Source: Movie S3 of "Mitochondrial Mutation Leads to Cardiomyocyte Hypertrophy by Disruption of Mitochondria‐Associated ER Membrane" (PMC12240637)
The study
The authors reprogram skin fibroblasts from a patient with maternally inherited diabetes and deafness into induced pluripotent stem cells (iPSCs), differentiate them into cardiomyocytes, and ask whether and how the mutation affects these cells. They compare three lines: WT (no mutation), HM (high load, about 80% mutant mtDNA) and LM (about 30%, made by treating HM with mito-TALENs, nucleases that remove mutant mtDNA).

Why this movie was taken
It is one of three matching recordings, one per line, of spontaneous contraction in culture. This one shows the LM cardiomyocytes. It is a single-panel, label-free transmitted-light view of a dense culture; no fluorescent marker is used, so brightness and colour do not report a molecule. No clock, scale bar or label is visible in the frames supplied. Frame interval, magnification and the exact culture day are not stated for this movie; the paper says Day 30 cardiomyocytes were used for experiments.

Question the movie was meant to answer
Do LM cardiomyocytes contract spontaneously, and if so how often, how strongly and where in the field?

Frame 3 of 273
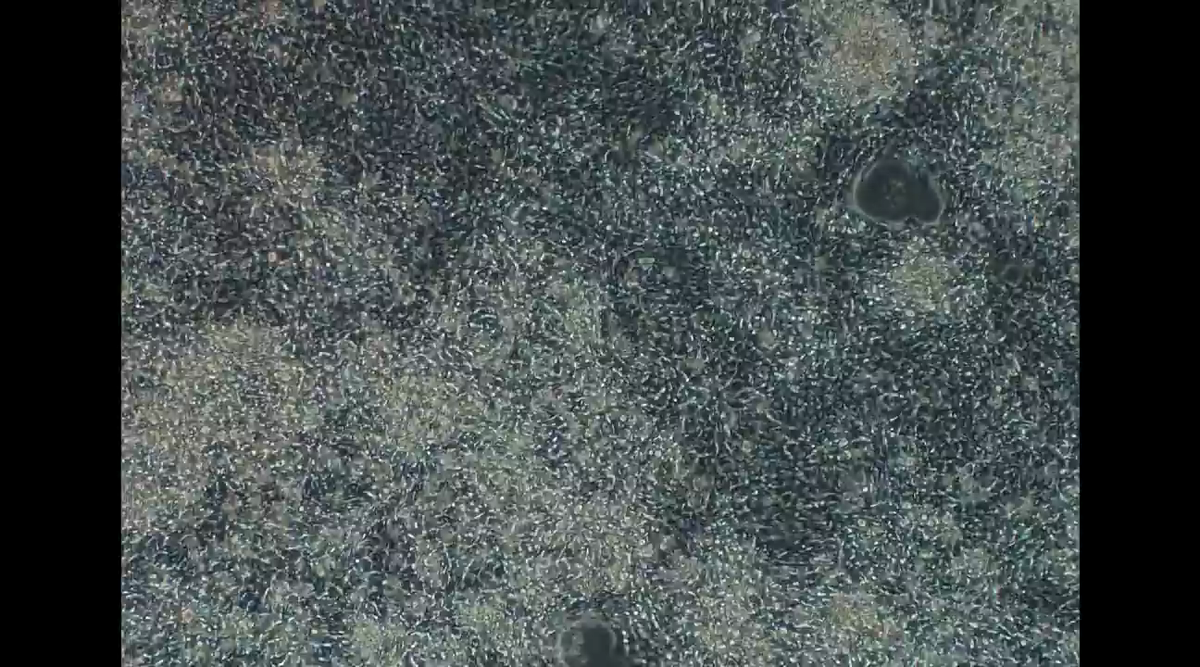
These LM cardiomyocytes form a crowded, nearly gap-free sheet in which neighbours touch almost everywhere, the arrangement that lets a beat spread from cell to cell. In iPSC-derived cardiomyocytes generally, pacemaker currents and calcium cycling trigger spontaneous action potentials, and gap junctions pass them on. Calcium entering through L-type channels releases more from the sarcoplasmic reticulum, myosin pulls on actin, and SERCA then pumps calcium back so the cell relaxes. Myosin and SERCA both consume ATP, supplied largely by mitochondria as these cells mature. The m.3243A>G mutation alters mitochondrial tRNA-Leu(UUR), which can impair synthesis of respiratory-chain subunits, usually above a threshold mutant load. At about 30%, LM cells may keep enough respiration to beat well; the movie tests whether they beat, not their ATP.

The sheet is uneven: fine, densely granular patches, probably thicker or more heaped cells, alternate with areas where short, bright-edged cell outlines stand out. Two rounded, smooth-edged bodies, one lobed, are probably cell aggregates or vesicles on the sheet. Contrast here comes from refraction and thickness, so it cannot identify cardiomyocytes. One still cannot separate rest from contraction; rhythmic, reversible displacement of this texture in later frames would show beating.

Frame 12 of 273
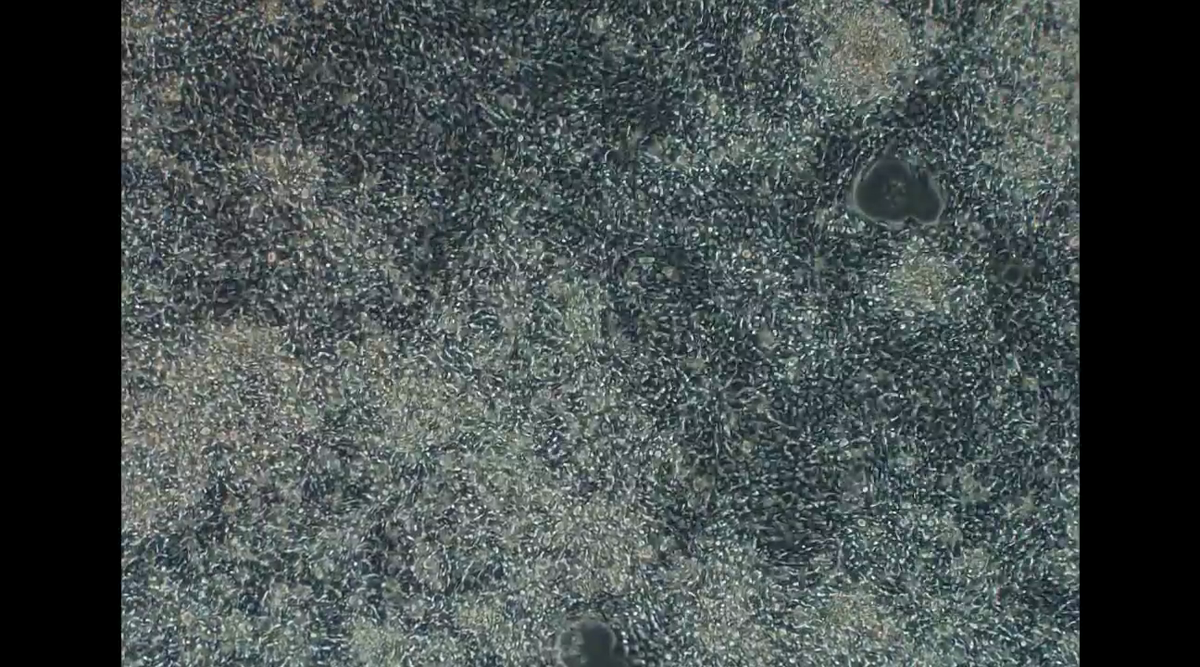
The LM sheet begins a contraction here, but only locally. From about frame 8, cells in the corner diagonally opposite the lobed body slide together toward that corner, reaching about 0.3% of the field's width by frame 12. Cells in the centre and around both the lobed body and the granular patch beside it have hardly moved, so the tissue between is being drawn out slightly. The texture also looks crisper across the whole culture, but that is more likely video compression than cell shortening.

A shared, directed slide in one part of the sheet fits cells that have fired first, or that are tugged by firing cells just outside the field. In iPSC-derived cardiomyocytes generally, an action potential opens L-type channels, calcium release follows, and cross-bridges shorten the cell. Neither voltage nor calcium is reported here. A start alone gives no rate, and says nothing about any effect of the remaining mutant mtDNA.

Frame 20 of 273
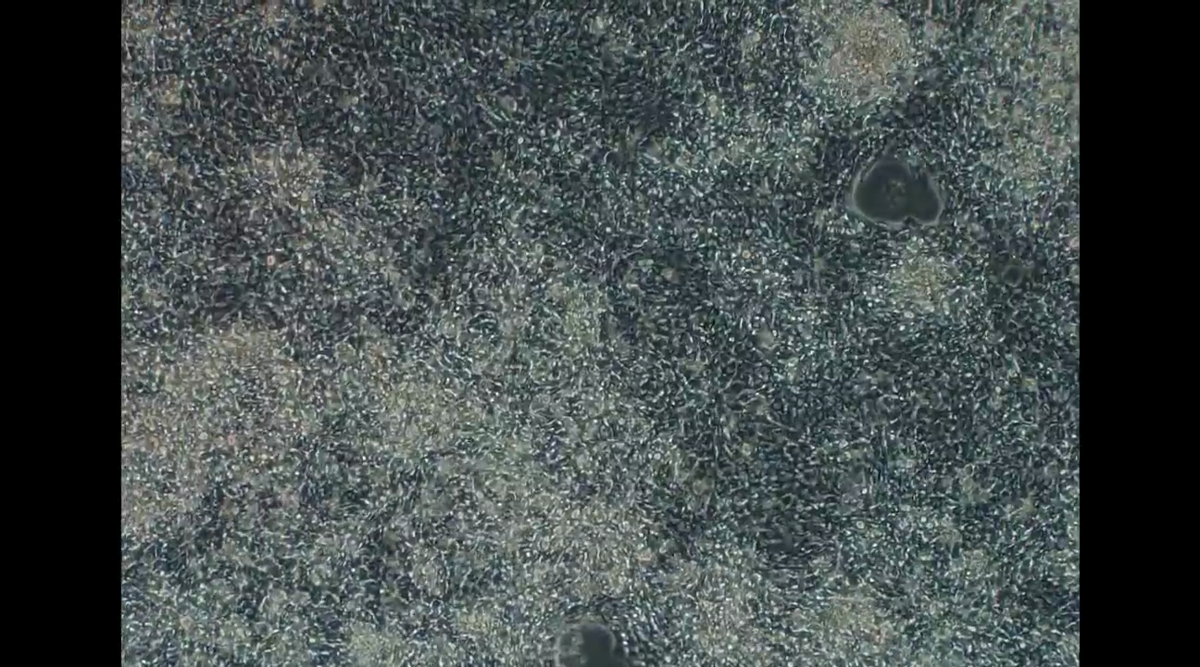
The twitch now grows and spreads across the LM sheet. Cells in the corner opposite the lobed body have moved almost 1% of the field's width toward that corner and are slowing near their turning point. The left-hand granular region follows with about two thirds of that shift, the centre with about a third, and cells around the lobed body are only starting. The movement therefore travels through the culture rather than striking it all at once.

The left-hand granular region is stretched, by roughly 2% in area, while it is carried along. Its cells are thus probably being pulled by earlier or stronger shortening nearer the corner or outside the field, rather than leading the twitch themselves. Stretch ahead of shortening is what late-firing cells would show in a mechanically joined sheet; weakly contractile or non-muscle cells would look the same. The fine edges that sharpen and soften from frame to frame are probably compression and are separate from this movement.

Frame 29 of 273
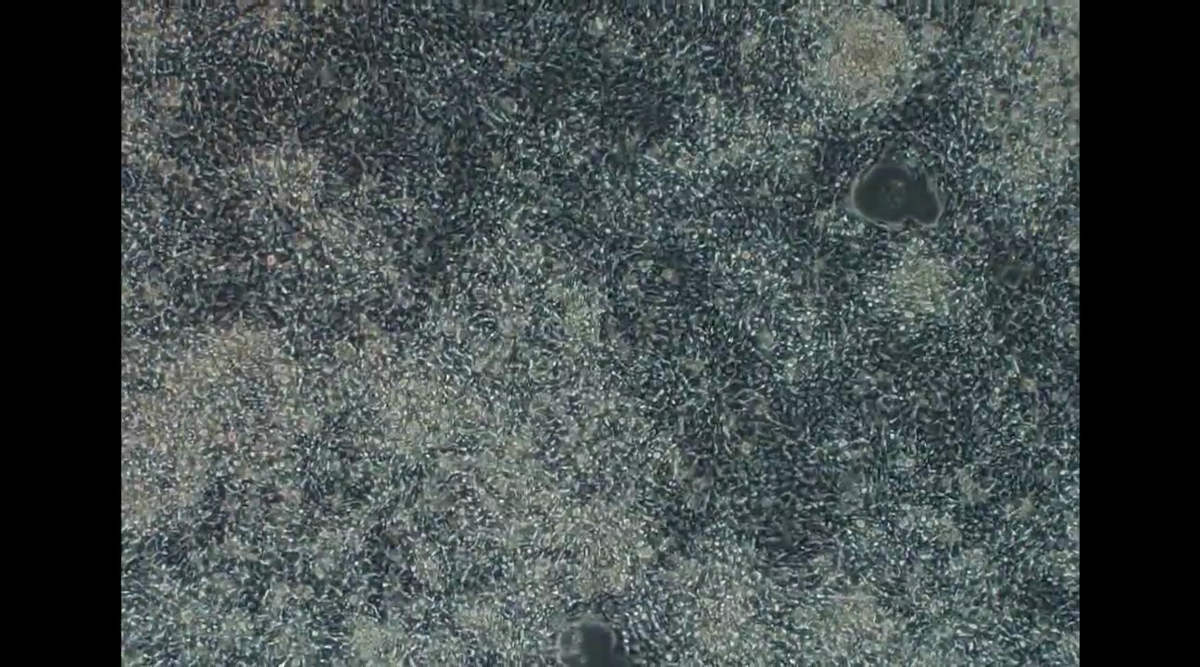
Relaxation begins in the LM sheet where the movement began, while the twitch is still arriving at the opposite side. Cells in the corner opposite the lobed body spring back most of the way, and their patch briefly becomes about 1% more compact than at rest, which fits local shortening after the initial stretch. The left-hand granular region turns around near frame 22 and the cells above it near frame 25, whereas cells around and beyond the lobed body are still near their largest shift at frame 29. The lobed body is carried about 0.1% of the field's width in the same direction, so the small change at its edge includes a pull passed on from the sheet.

Contraction and recoil therefore follow the same order. As calcium is pumped away and cross-bridges detach, elastic neighbours and attachments can restore cell length; early cells probably recover while late ones are still active. Passive transmission of force could add to the delay, so this is a mechanical wave, not a measured electrical one.

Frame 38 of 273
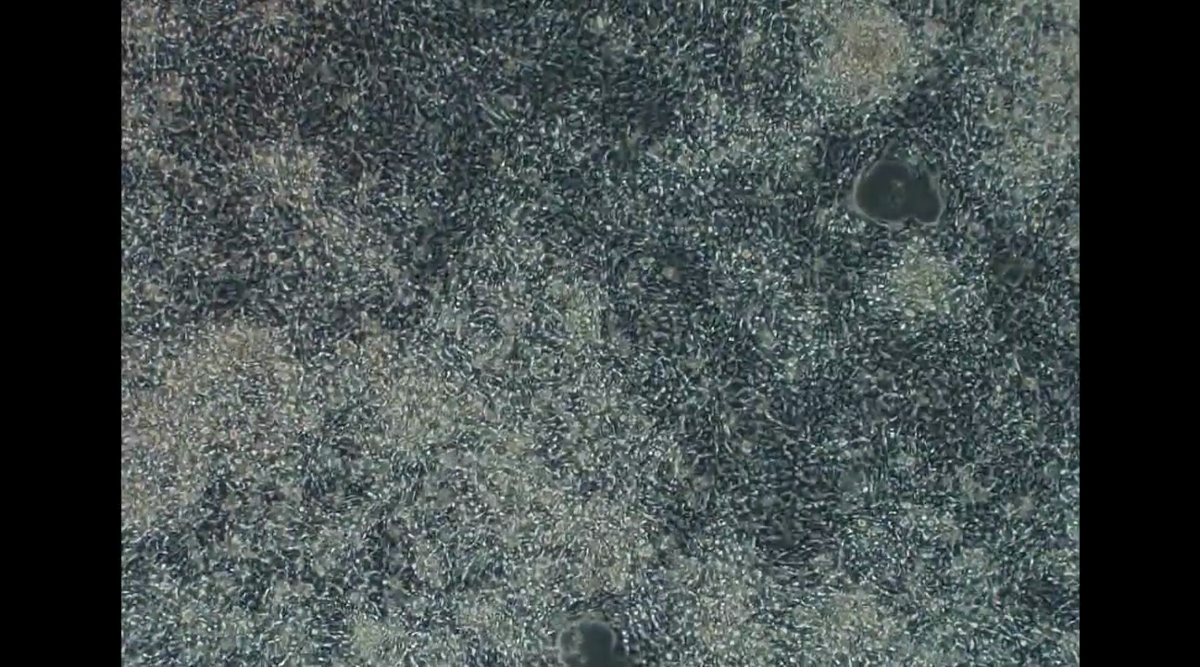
The LM sheet finishes relaxing, so the twitch is complete. Cells beyond the lobed body, the last to be displaced, lose the rest of their shift, and by frame 38 every region lies within a few hundredths of a percent of the field's width from its earlier resting place. The higher upper margin of the lobed body and the slight shift of the nearby granular patch are this recoil: both had been carried toward the opposite corner and now come back with their neighbours, the body a little behind them.

The full return is what reversible cross-bridge cycling should give. Once SERCA and the sodium-calcium exchanger lower calcium, the myofilaments release and stretched neighbours pull the cells back to length. From onset in the first corner to rest everywhere takes about 30 frames, long because the regions take turns. One twitch gives no rhythm, and without calcium or ATP readings it gives no measure of how the remaining mutant mtDNA affects energy supply.

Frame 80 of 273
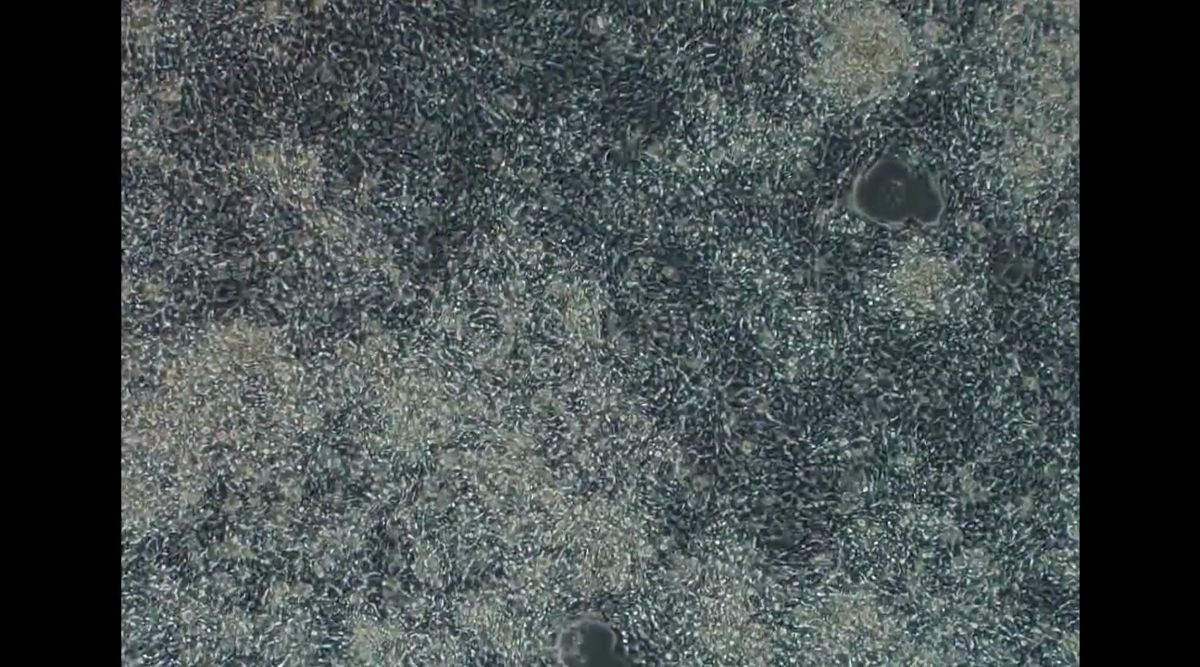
The LM sheet beats again, and the beat repeats the first one in place, size and order. Cells in the corner opposite the lobed body reach their turning point near frame 56, about 36 frames after the previous one. The left-hand granular region follows at about 58, the cells above it at about 61, and the lobed body is still displaced at about 62 to 64. All regions are back at rest by the mid-70s. By frame 80 the first corner has just begun to move again.

The same corner leading twice suggests a stable pacemaker site at or beyond that edge, with coupled cells following, though cells that simply contract sooner after excitation could lead mechanically without firing first. The lobed body's change in outline position belongs to this cycle: it is pulled along and recoils. The granular patches keep their borders and no gap opens, so each twitch strains the sheet without tearing it. A beat interval in seconds still needs the frame interval.

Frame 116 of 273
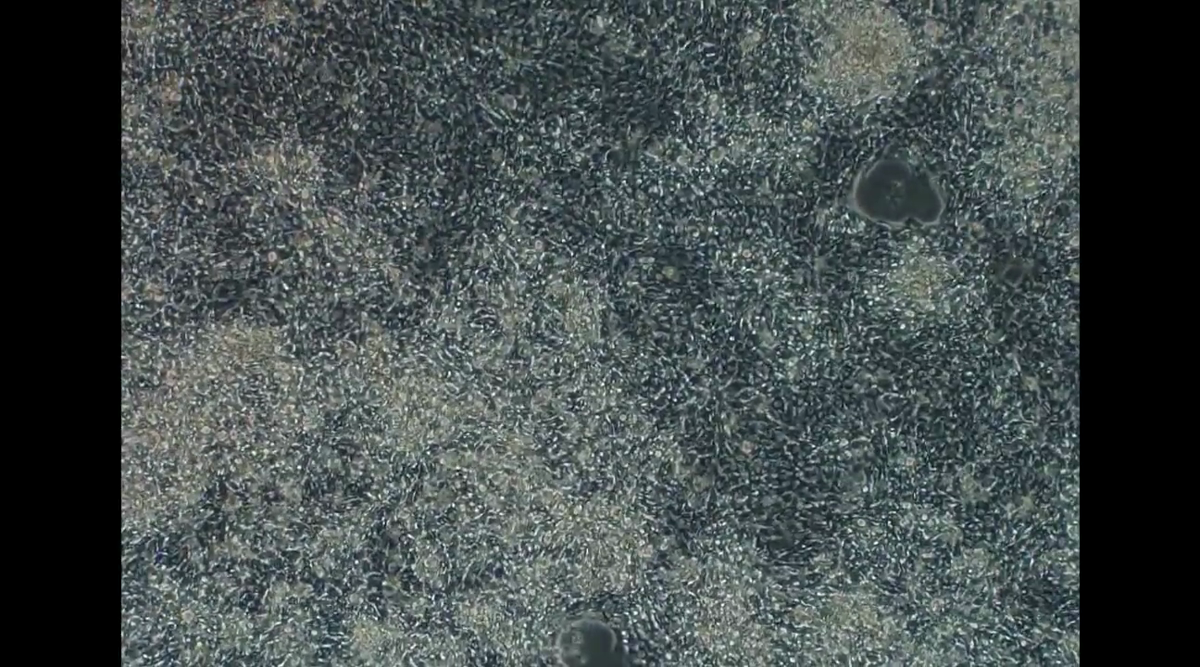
The LM sheet completes a third beat and returns to the same architecture. The corner opposite the lobed body turns around near frame 91, again about 36 frames after the last beat, and the cells above the left-hand granular region about five frames later; the size of the shift is unchanged. The lobed body moves and recoils with it, latest of all. Frames 80 and 116 look alike because they fall at the same phase: in both, most of the sheet rests while the first corner is just starting to move.

The return to rest after each twitch means no contracture builds up. In cardiomyocytes generally, persistent calcium overload or severe ATP loss can leave myofilaments shortened; here cells regain their resting spacing, so cross-bridges evidently release between beats. That shows adequate relaxation for this unpaced rhythm, not normal respiration at this mutant load, since glycolysis could supply part of the ATP.

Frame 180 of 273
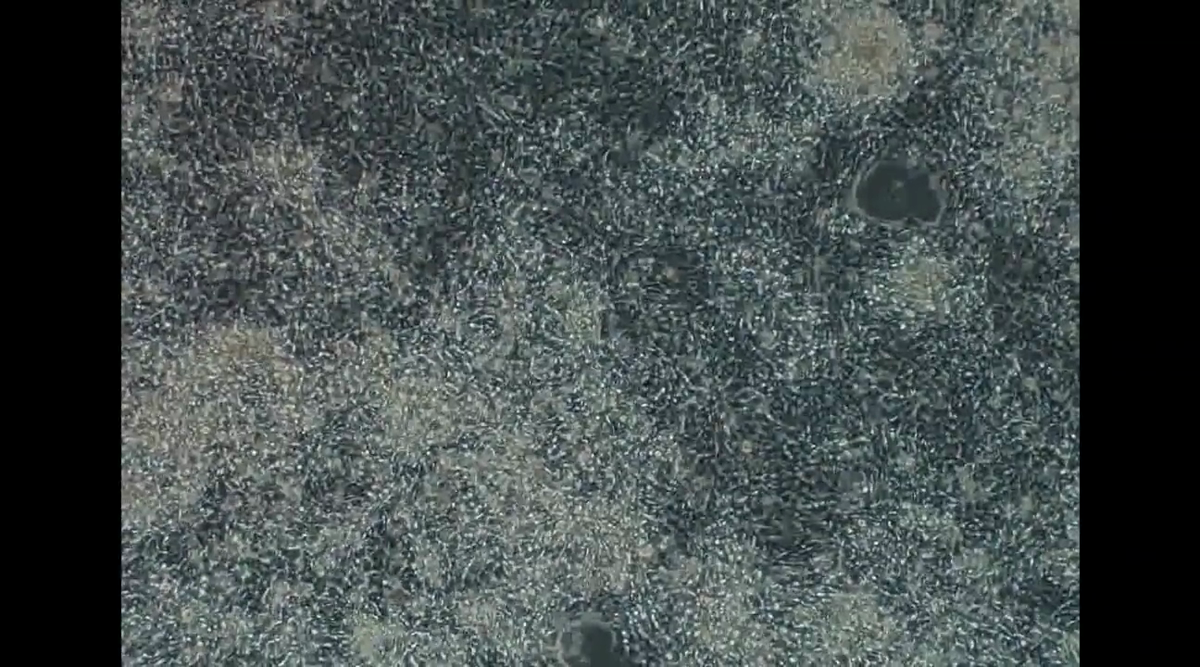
The LM sheet beats twice more, with the corner opposite the lobed body turning around near frames 128 and 163. The interval stays at 35 to 36 frames, the shift keeps its size, and the movement again crosses from that corner toward the lobed body. At frame 180 the first corner is already at rest, while cells above the granular region and beyond the lobed body are completing the last tenth or so of their return. Each region regains its starting position almost exactly, so five beats leave no lasting shortening, tearing or rounding up.

That constancy suggests that calcium release and clearance recover fully between beats, with no sign of fatigue over this short run. Single-cell outlines soften abruptly near frame 125 and stay soft through both beats, at rest and at full displacement alike. They soften over both rounded bodies too, so this is probably compression or focus rather than cells swelling or flattening. The beat itself neither weakens nor slows with it.

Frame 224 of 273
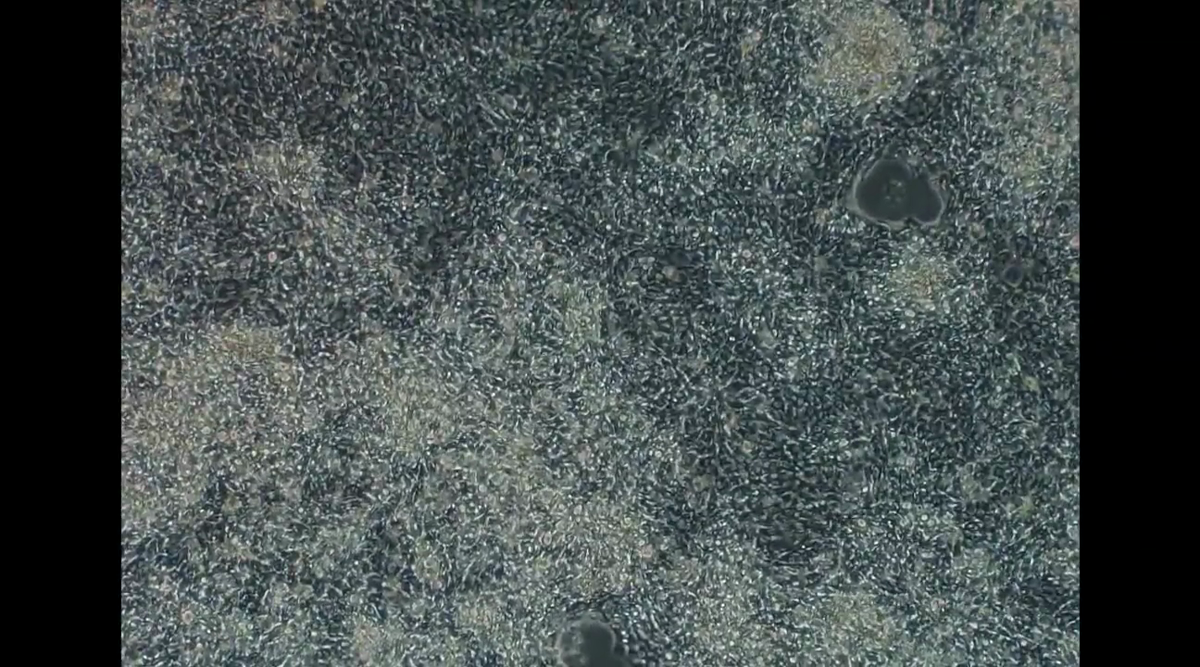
The LM sheet contracts and relaxes once more, then starts the next beat. The corner opposite the lobed body turns around near frame 199, the cells above the granular region about five frames later and the lobed body near 206. All return to rest around frame 219. By frame 224 cells in the first corner have begun to slide again while the rest of the sheet still lies at its unchanged resting length.

Cell outlines have become crisp again across the culture and on both rounded bodies, with no change in the size or order of the beat. The softening at frame 180 was therefore probably optical or from compression, not cell swelling.

The same leading corner, interval and return in every beat fit one stable source pacing coupled cells. Regular release and re-shortening both need ATP, so supply keeps pace with this workload, but the movie does not show whether it comes from respiration or glycolysis.

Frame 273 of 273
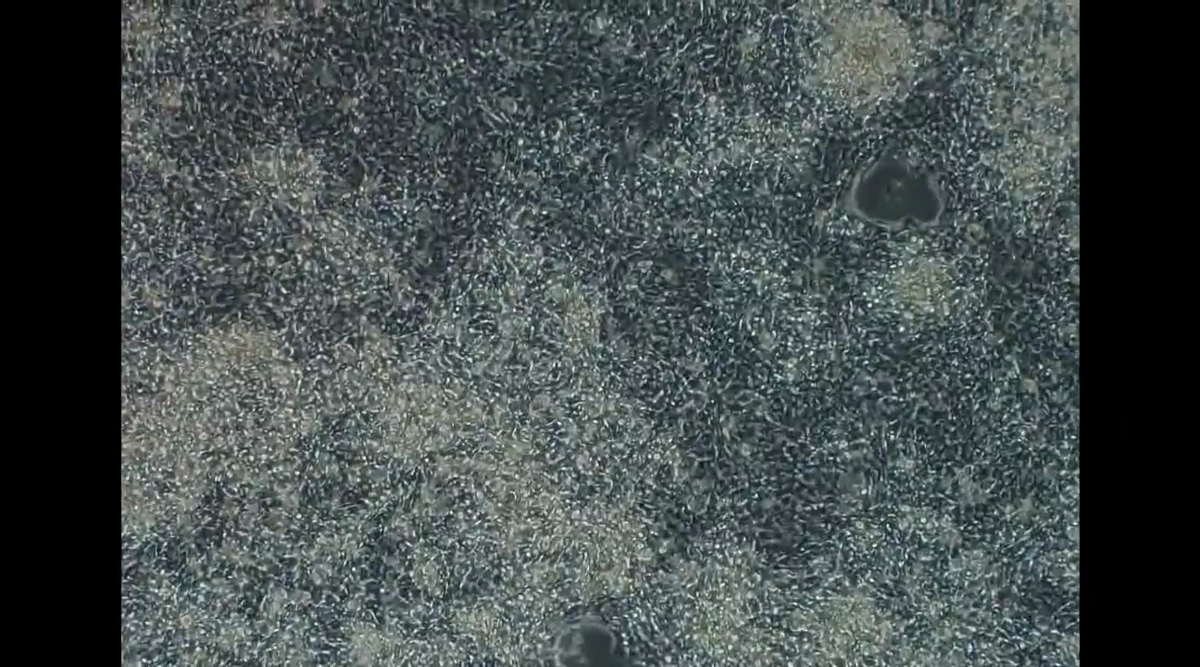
The LM sheet is still beating when the recording ends. A seventh beat peaks in the corner opposite the lobed body near frame 234, spreads toward the lobed body and has relaxed everywhere by about 255. An eighth peaks in the first corner near 270. At frame 273 that corner has just begun to recoil while the left-hand granular region, the cells above it and those around the lobed body are still moving outward, so the movie stops in mid-beat.

The lobed body is pulled along and recoils in the seventh beat, peaking near frame 243. Its less distinct notch behaves differently: it persists at frame 257, when the sheet is at rest, and its margin is blocky there. That is probably leftover compression rather than cells squeezing the body.

Beats still come about every 36 frames with an unchanged shift, so these cells sustain a regular rhythm to the end. What share of their ATP comes from mitochondria carrying the remaining mutant mtDNA is not reported.

